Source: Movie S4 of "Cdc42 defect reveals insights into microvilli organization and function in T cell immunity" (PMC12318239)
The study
The authors delete or inhibit Cdc42, a small Rho-family GTPase that regulates actin, in mouse T cells. They examine microvilli, the finger-like protrusions on the cell surface, and T cell behaviour in culture and in living mice.

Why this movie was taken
It is part of the in vivo comparison of T cells near antigen-presenting cells. Dendritic cells (DCs) loaded with OVA323-339 peptide were injected into the footpad of wild-type mice. OT-II CD4+ single-positive thymocytes, which recognise this peptide, were injected intravenously 24 h later, and the popliteal lymph node was imaged by two-photon microscopy for 2 h, starting another 24 h later. Left: WT (Cdc42f/f OTII). Right: KO (Cdc42f/f CD4Cre OTII). Red: DCs (CMRA). Green: transferred T cells (CMFDA). Blue: dextran (Cascade Blue), injected intravenously in a related movie to show vessels. White boxes mark regions in the wide view; a later close view has dashed circles and a 20 µm scale bar. Per the caption, two DC-interacting T cells per condition are circled and tracked for 35 min, with paths as dotted lines. A clock starts at 00:00:00; the frame interval is not given.

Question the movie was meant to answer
How do T cells with and without Cdc42 move and behave around antigen-loaded DCs in the lymph node?

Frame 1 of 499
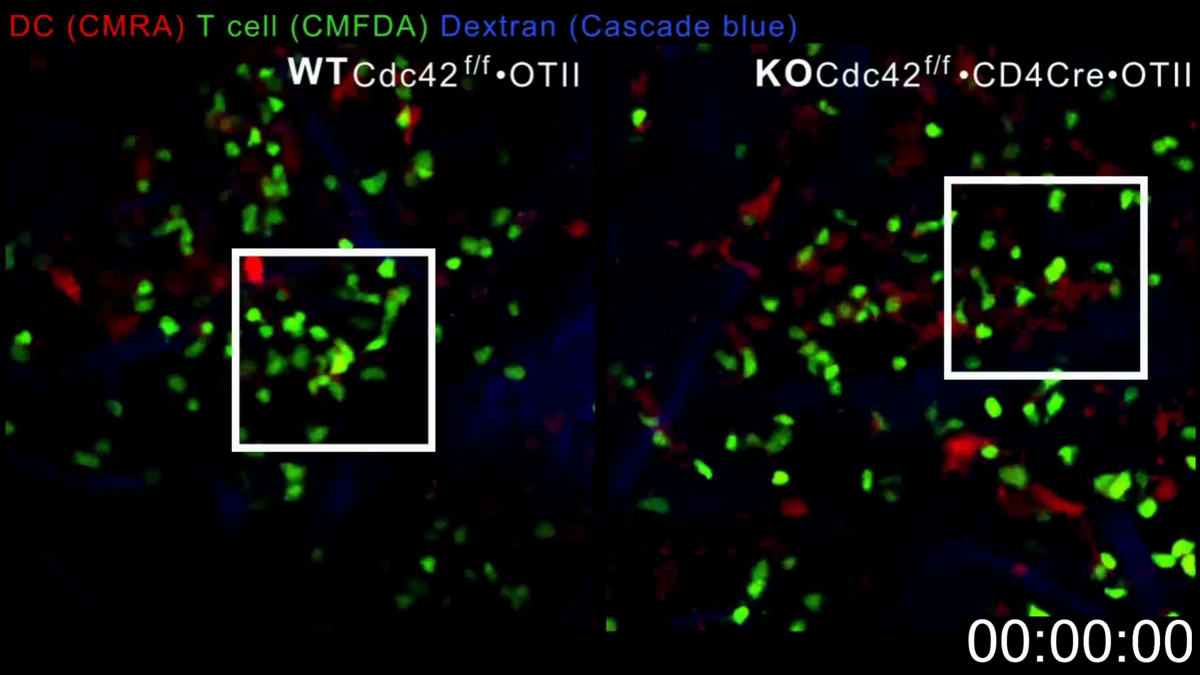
A lymph node is bringing antigen-bearing dendritic cells together with the T cells that can recognise their cargo. DCs injected into the footpad reach the popliteal node through lymphatics, while OT-II T cells enter from the blood and crawl through the T zone, scanning DC surfaces. When the T cell receptor recognises OVA peptide on MHC class II, a T cell normally slows and holds the DC, and in other studies it regains motility about a day later, roughly the stage filmed here. Cdc42 helps organise the actin behind cell polarity and protrusions, including the microvilli thought to probe DCs, so its loss could alter crawling, contact or both. Microvilli themselves are too small to resolve here.

At time zero, CMFDA-labelled T cells of both genotypes already lie among CMRA-labelled DCs, so Cdc42-deficient cells can still reach the node. In the boxed WT region, many T cells crowd together and some overlap DC signal, suggesting contact, though cells at different depths could also overlap. The boxed KO T cells sit more loosely around branching DCs. Both populations mix rounded cells, perhaps arrested, with elongated ones, probably crawling. One frame cannot establish speed or contact duration, and local DC and T cell density differs between the nodes.

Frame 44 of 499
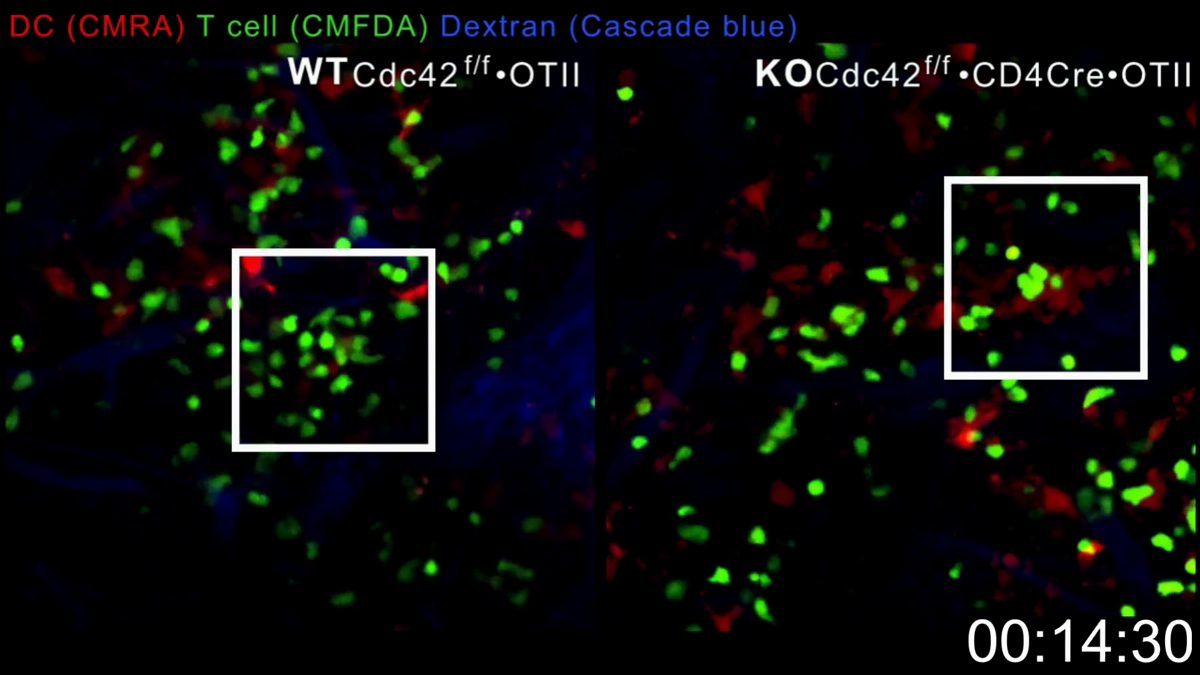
Cdc42-deficient T cells can still gather on a DC and stay there, so losing this GTPase has not abolished crawling or contact. In the boxed KO region, scattered T cells converge on the branching DC within about 5 min. By 7:30 they form a tight cluster that keeps changing shape; from about 11:00 it strings out and sheds one T cell toward the DC's edge, but the rest are still packed at 14:30. Below the box, a compact KO T cell stays beside a bright DC for roughly 12 min while other T cells change position. Farther down, another KO T cell lies against a small DC from time zero and shifts only about 10 µm. That is what a stop signal from peptide recognition could produce. In other work with OT-II cells and peptide-loaded DCs, ICAM-1 on the DC supports some lasting conjugates, but arrest itself does not need it (PMC6682365); TCR signalling is not reported here.

The WT crowd also persists, but its members rearrange and look somewhat more dispersed around dim DC signal, consistent with local crawling and repeated scanning. Whether KO cells hold DCs longer remains unsettled: neighbours are hard to follow individually, and the KO region contains more visible DC surface.

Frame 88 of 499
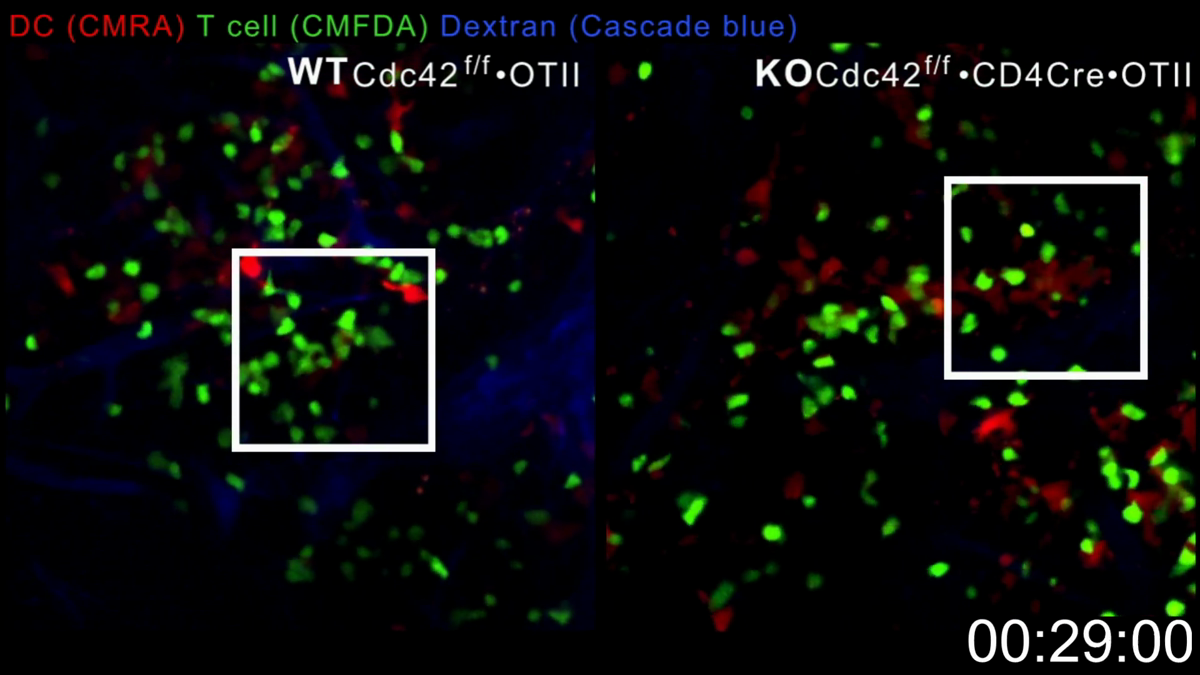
Cdc42-deficient T cells can let go of a DC as well as hold one, so the KO cluster in the box was a temporary gathering rather than a fixed conjugate. It stays tight until about 19:30, stretches into a chain by 21:30 and splits by 24:00. By 29:00 only a few separated T cells remain along the branching DC, which itself stays in place. The T cells have therefore probably crawled off, although some could have left the imaged depth.

Other KO T cells behave differently. Below the box, two compact ones each stay beside a bright DC for the whole 14.5 min while nearby clumps loosen and re-form, so stable and transient contacts coexist. Differences in peptide–MHC display or in T cell activation state could explain this.

The WT crowd also reshuffles, gathering into a looser band by 29:00, with T cells repeatedly beside the bright DC at its edge. Both genotypes thus remain motile and able to make contact; relative speed and dwell time still need individual tracks.

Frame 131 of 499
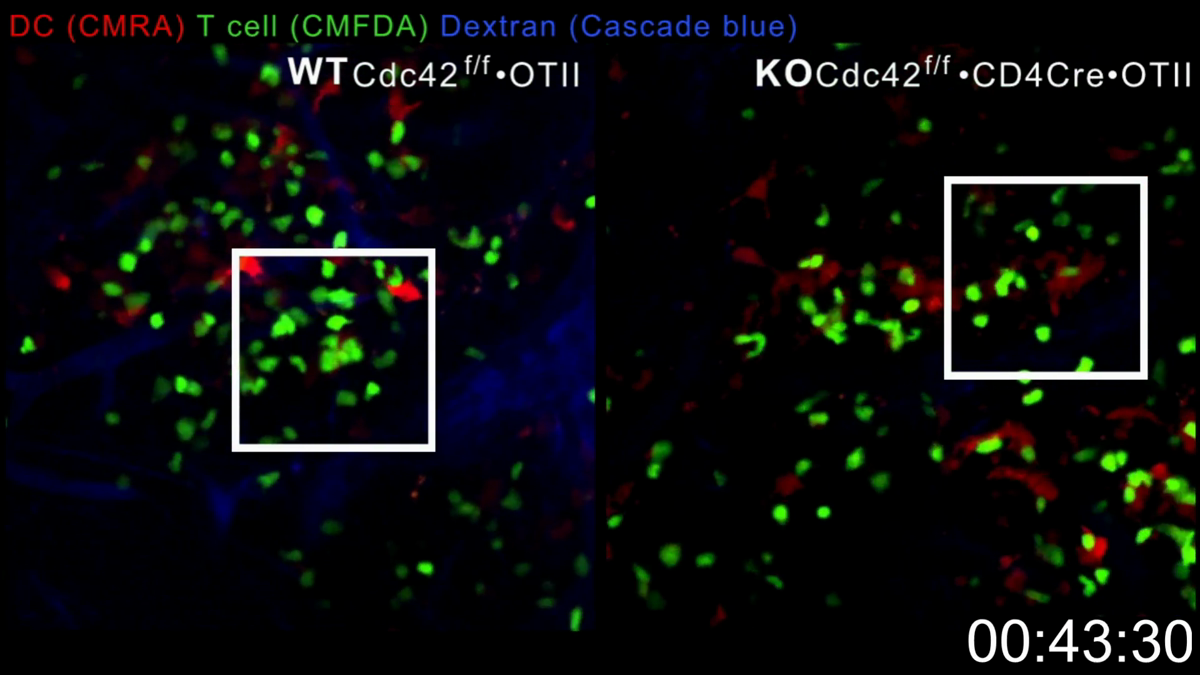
DCs are actively reshaping the surface available to T cells, so contacts can change even when a T cell does not crawl. Below the KO box, one compact DC elongates from about 33:30 into a curved process while its neighbour stretches out too, probably through actin-driven dendrite extension. By 43:30 an elongated Cdc42-deficient T cell lies along the curved process.

Farther down, a compact KO T cell stays on its bright DC throughout, probably continuing one of the stable contacts noted earlier. In the box, two KO T cells on the branching DC draw together and a third joins by 36:00; a small group remains there at 43:30. Nearby, a few KO T cells move only one or two cell diameters without obvious DC contact. Slow movement therefore does not by itself prove antigen-dependent arrest; unlabelled DCs or impaired motility could explain it.

WT T cells regroup into small clumps around dim DC signal, again showing local rearrangement rather than dispersal.

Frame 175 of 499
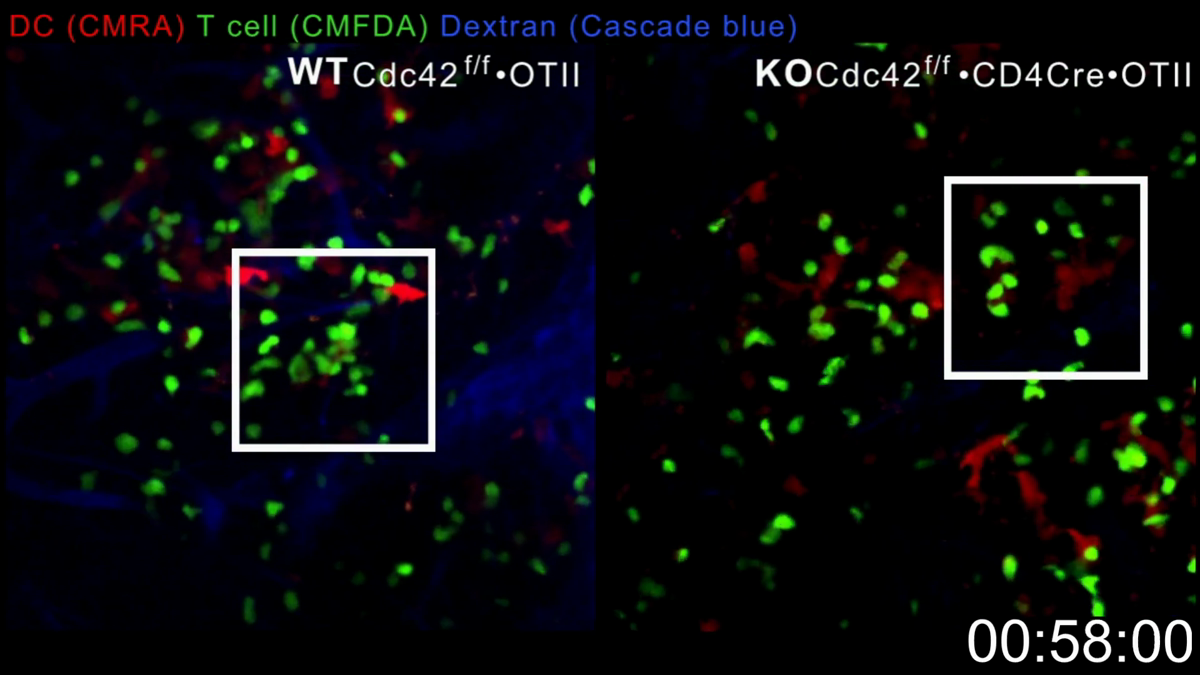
Cdc42-deficient T cells are making both brief and lasting DC contacts side by side. On the curved DC below the box, the elongated T cell shifts by 45:30 and is gone from that site by 48:30; others lie along the same DC at 50:30 and 53:00, and little T cell signal remains by 58:00. Such turnover is consistent with scanning. Farther down, a compact KO T cell keeps its place on the bright DC for all 14.5 min, even as that DC extends a long process from about 47:00. This cell can be followed back to time zero and has stayed within about 10 µm, so its contact has probably lasted most of an hour. Adhesion there withstands DC remodelling, although TCR engagement is not measured.

In the box, one elongated KO T cell crawls away from the group by about 47:00, and another stretches along the branching DC's body near 51:00 and is gone by 54:20, again a brief contact. The rest settle into an arc around faint DC signal beside that body. A nearby KO T cell without visible DC contact barely moves until 53:00, then shifts slightly, again showing that slowness alone is not arrest.

WT T cells loosen, then pack around dim DC signal by 58:00, so WT clustering is also renewed locally.

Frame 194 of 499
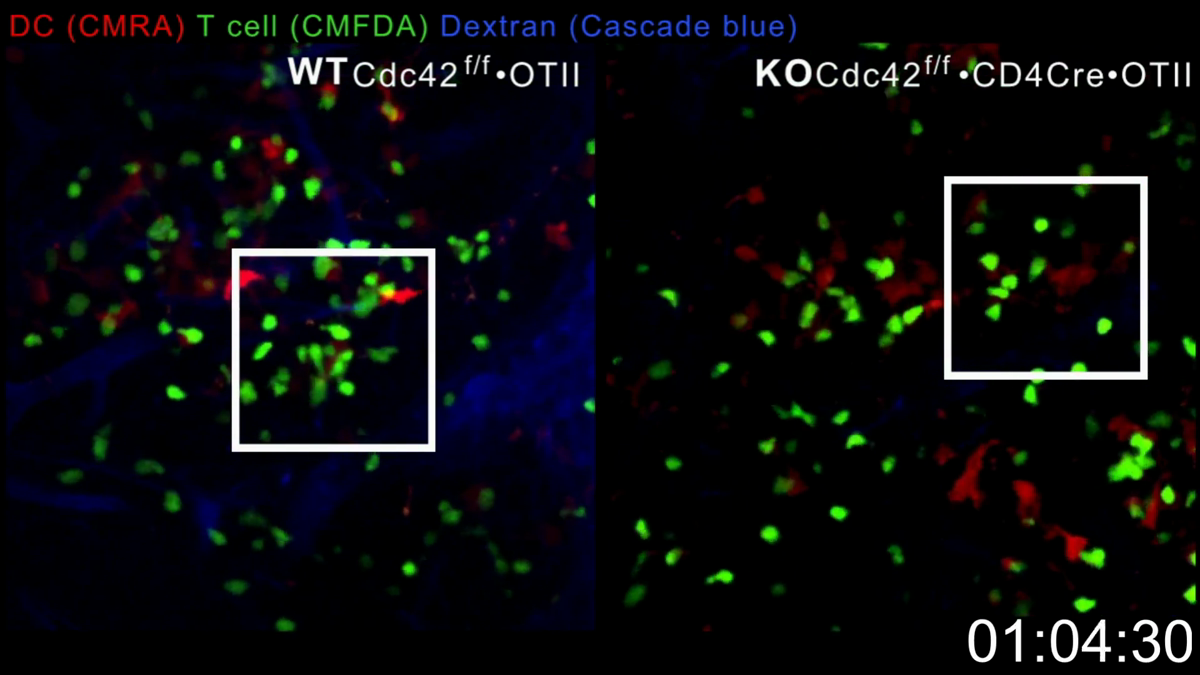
Cdc42-deficient T cells can come together at one DC, with a newcomer joining a long-standing partner. Below the box, the compact KO T cell that overlapped the bright DC's body at 58:00 sits at its edge by 1:00:00. From about 1:01:00 a second T cell reaches the DC from the other side, crosses over its body in about 3 min, and by 1:04:30 lies between the DC and the first cell. The first cell's place is almost unchanged, so the DC has probably drawn back from it and the old contact may be loosening. The newcomer's crossing looks more like scanning than arrest, although it ends pressed against the DC's edge.

DC remodelling runs the other way here: the neighbouring DC pulls its long process back into a compact body and the curved DC loses its arch, probably by retracting dendrites, although a small depth shift could contribute.

In the box, the KO arc tightens, then one T cell moves about a cell diameter toward the branching DC while the others stay. The KO T cell without visible DC contact also creeps slowly.

WT T cells loosen from their packed group but remain around the dim DC. T cell signal overlaps the bright DC at the box edge from about 1:00:00, so WT contacts are forming too.

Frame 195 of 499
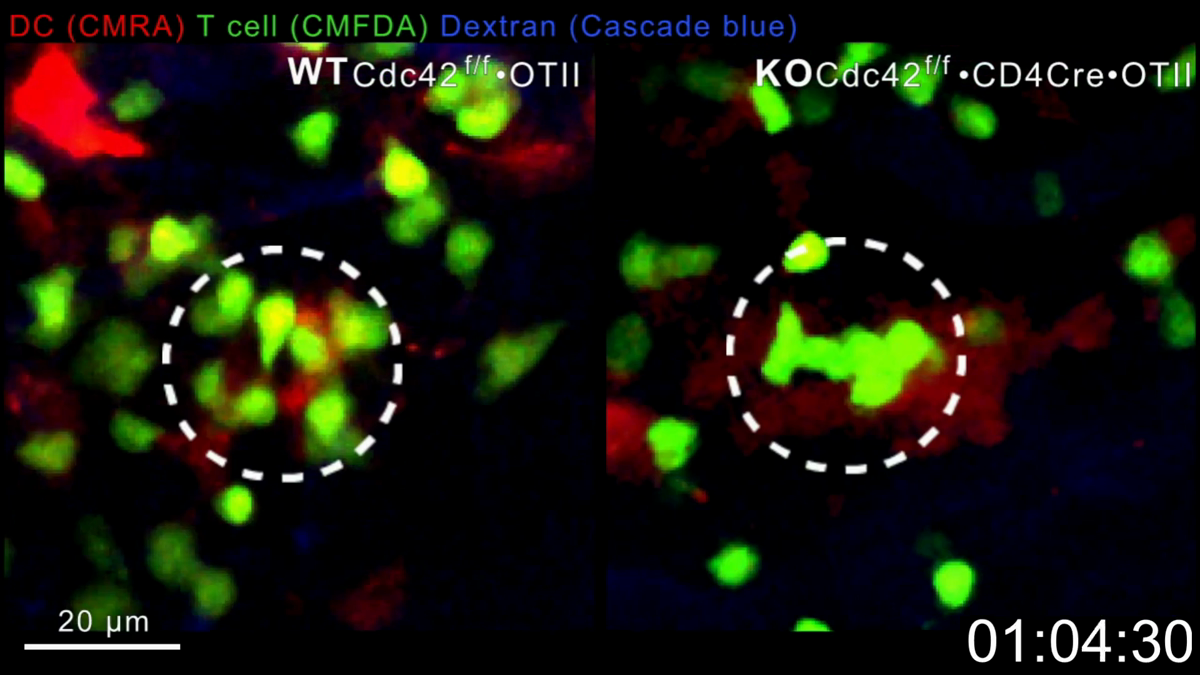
T cells of both genotypes pack several at a time around a single DC, an arrangement that lets many OT-II cells sample the same peptide–MHC surface. The movie has cut to a magnified view of the two boxed regions. The clock still reads 1:04:30, but the cells match the wide view at 10:00, so the KO mass is the cluster that formed on the branching DC during the first minutes and not a new gathering.

About eight WT T cells surround patchy DC signal inside the circle. Most are rounded, but one tapers to a point, suggesting a crawling cell or one deformed by its neighbours. Cdc42-deficient T cells form a merged clump about 23 µm long over a broad DC roughly 55 µm across. That could mean tight T cell–T cell packing, or just overlap in depth. The magnification now lets single cells be followed where the wide view showed only a cluster.

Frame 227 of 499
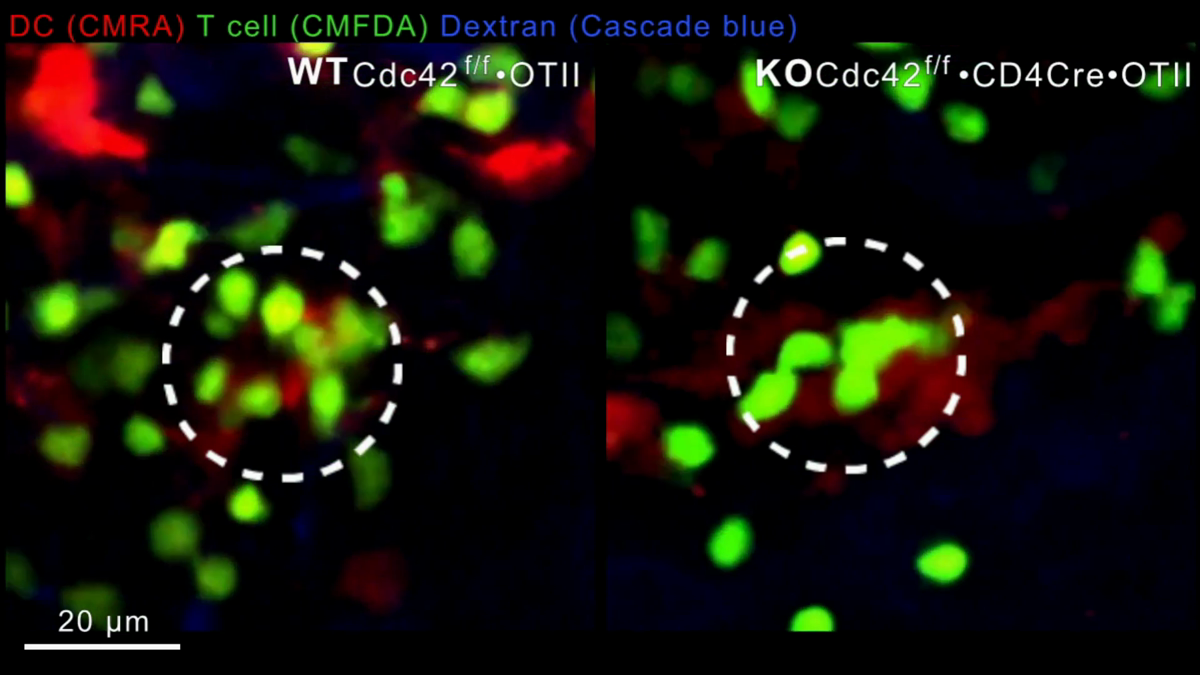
Cdc42-deficient T cells can loosen from each other without leaving the DC they share. Within about 1.5 min, from 10:00 to roughly 11:40, the KO clump resolves into two cells in a short chain and a bent mass, probably of two or more cells, with a narrow gap between them, all still over the DC. The chain's outer end shifts by about a cell diameter, a few micrometres per minute. This suggests that the clump was a group of separable cells in contact or overlapping in depth. Crawling over the DC while staying attached would explain it, but so would cells rounding up and letting go of their neighbours.

WT T cells mostly hold their places around the patchy DC. The tapered one has rounded up there, so it has probably withdrawn its narrow end rather than crawled away.

The close view is frozen at 10:00 until the end of this interval, so the change is less sudden than it looks. It is too short to compare WT and KO dwell times.

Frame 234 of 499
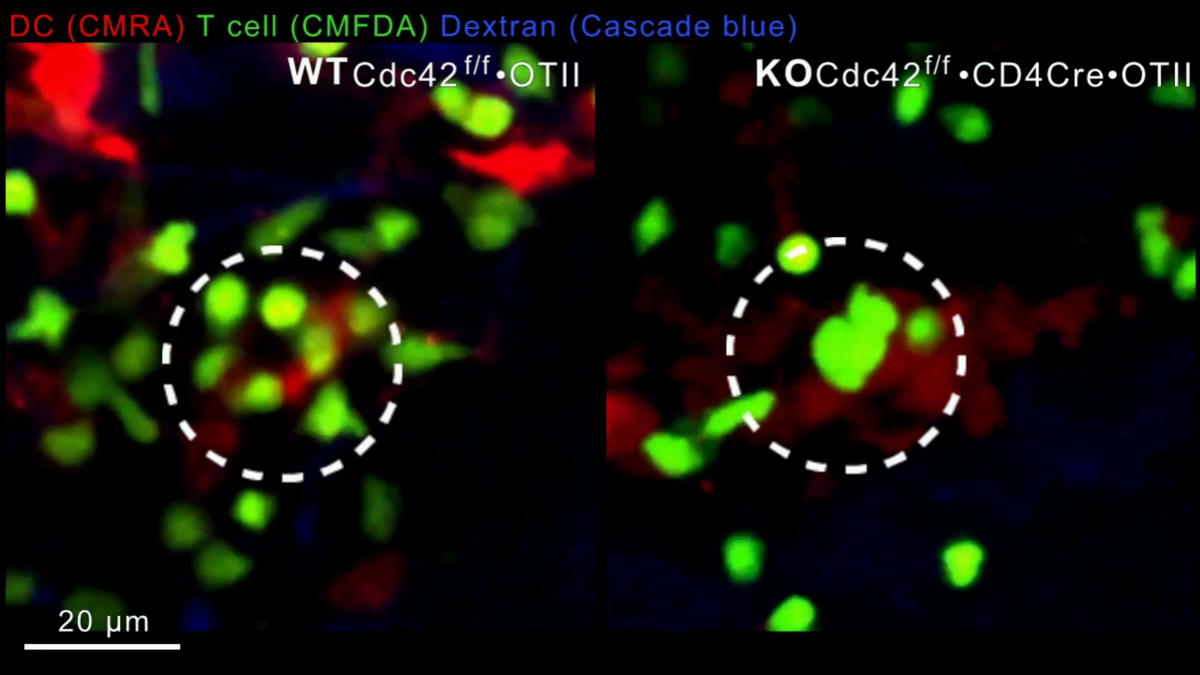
Cdc42-deficient T cells are trading partners on the shared DC: some pack together while one heads outward. By about 14:00 the inner cell of the chain has moved about half a cell diameter into the bent mass, and together they have rounded up into a compact clump. The outer cell loses touch with it, stretches into a narrow shape and moves to the DC's edge, meeting a neighbour there. This probably shows active crawling, so Cdc42 loss still leaves a T cell able to polarise. Other actin regulators such as Rac could support it: T cells lacking Rac1 and Rac2, or the Rac activator DOCK2, migrate very poorly in lymph nodes (PMC4865483). A dim, rounded cell also separates from the bent mass, supporting the idea that it held several cells. Its dimness suggests a different depth.

Most WT T cells hold their places around the patchy DC, though one becomes angular. Just outside the circle, another stretches and advances several micrometres toward the group. Holding and crawling therefore coexist in both genotypes over these 2–3 min, and a handful of cells cannot say which genotype is faster.

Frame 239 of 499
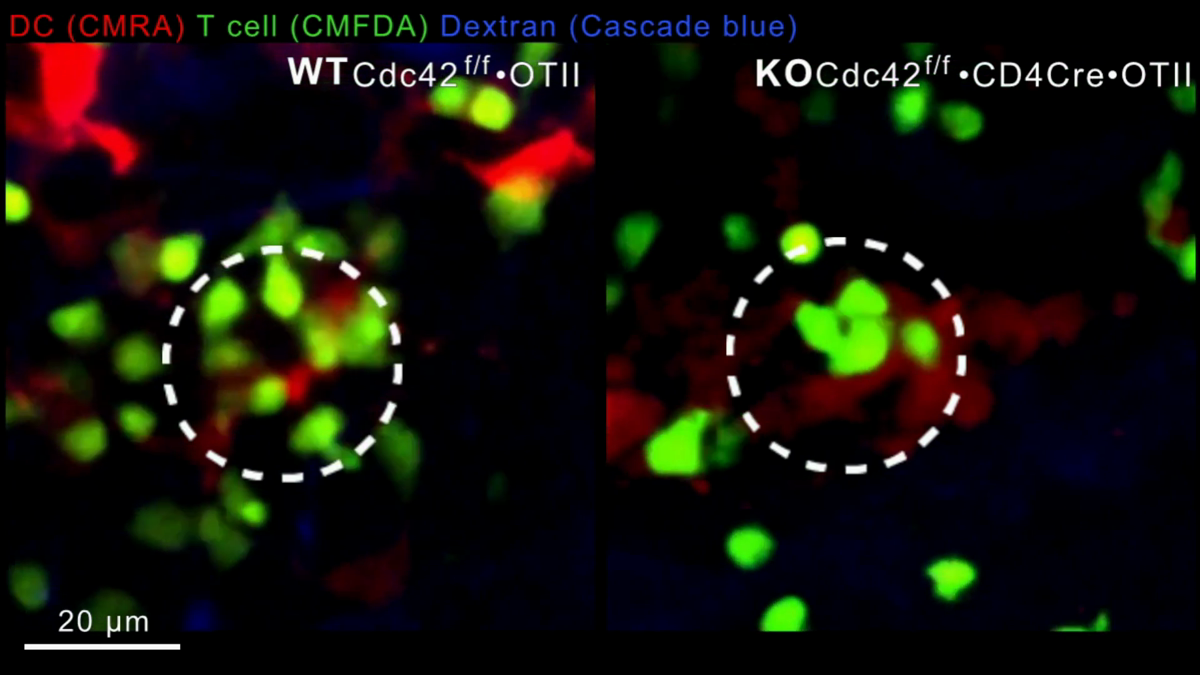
WT T cells are still joining the group on this DC while those already there stay put. The stretched cell beside the circle crawls in with its tapered end trailing, then withdraws that tail and broadens against the group beside the DC. Polarised crawling followed by spreading would fit a new contact, perhaps with a stop signal, but its neighbours' signal now overlaps it. Another T cell goes from round to teardrop-shaped, drawn out away from the DC while its body hardly moves; it is probably repolarising, and has not left. Outside the group, the bright WT DC bends and its signal comes to overlap a nearby T cell.

On the KO DC, the compact clump opens into three lobes around a small gap, further evidence that it holds several cells, which remain on the DC. The cell that had headed outward shortens and merges in outline with its neighbour at the DC's edge. Cdc42-deficient cells thus elongate and round up again, though whether that pair has formed an adhesive contact is not shown.

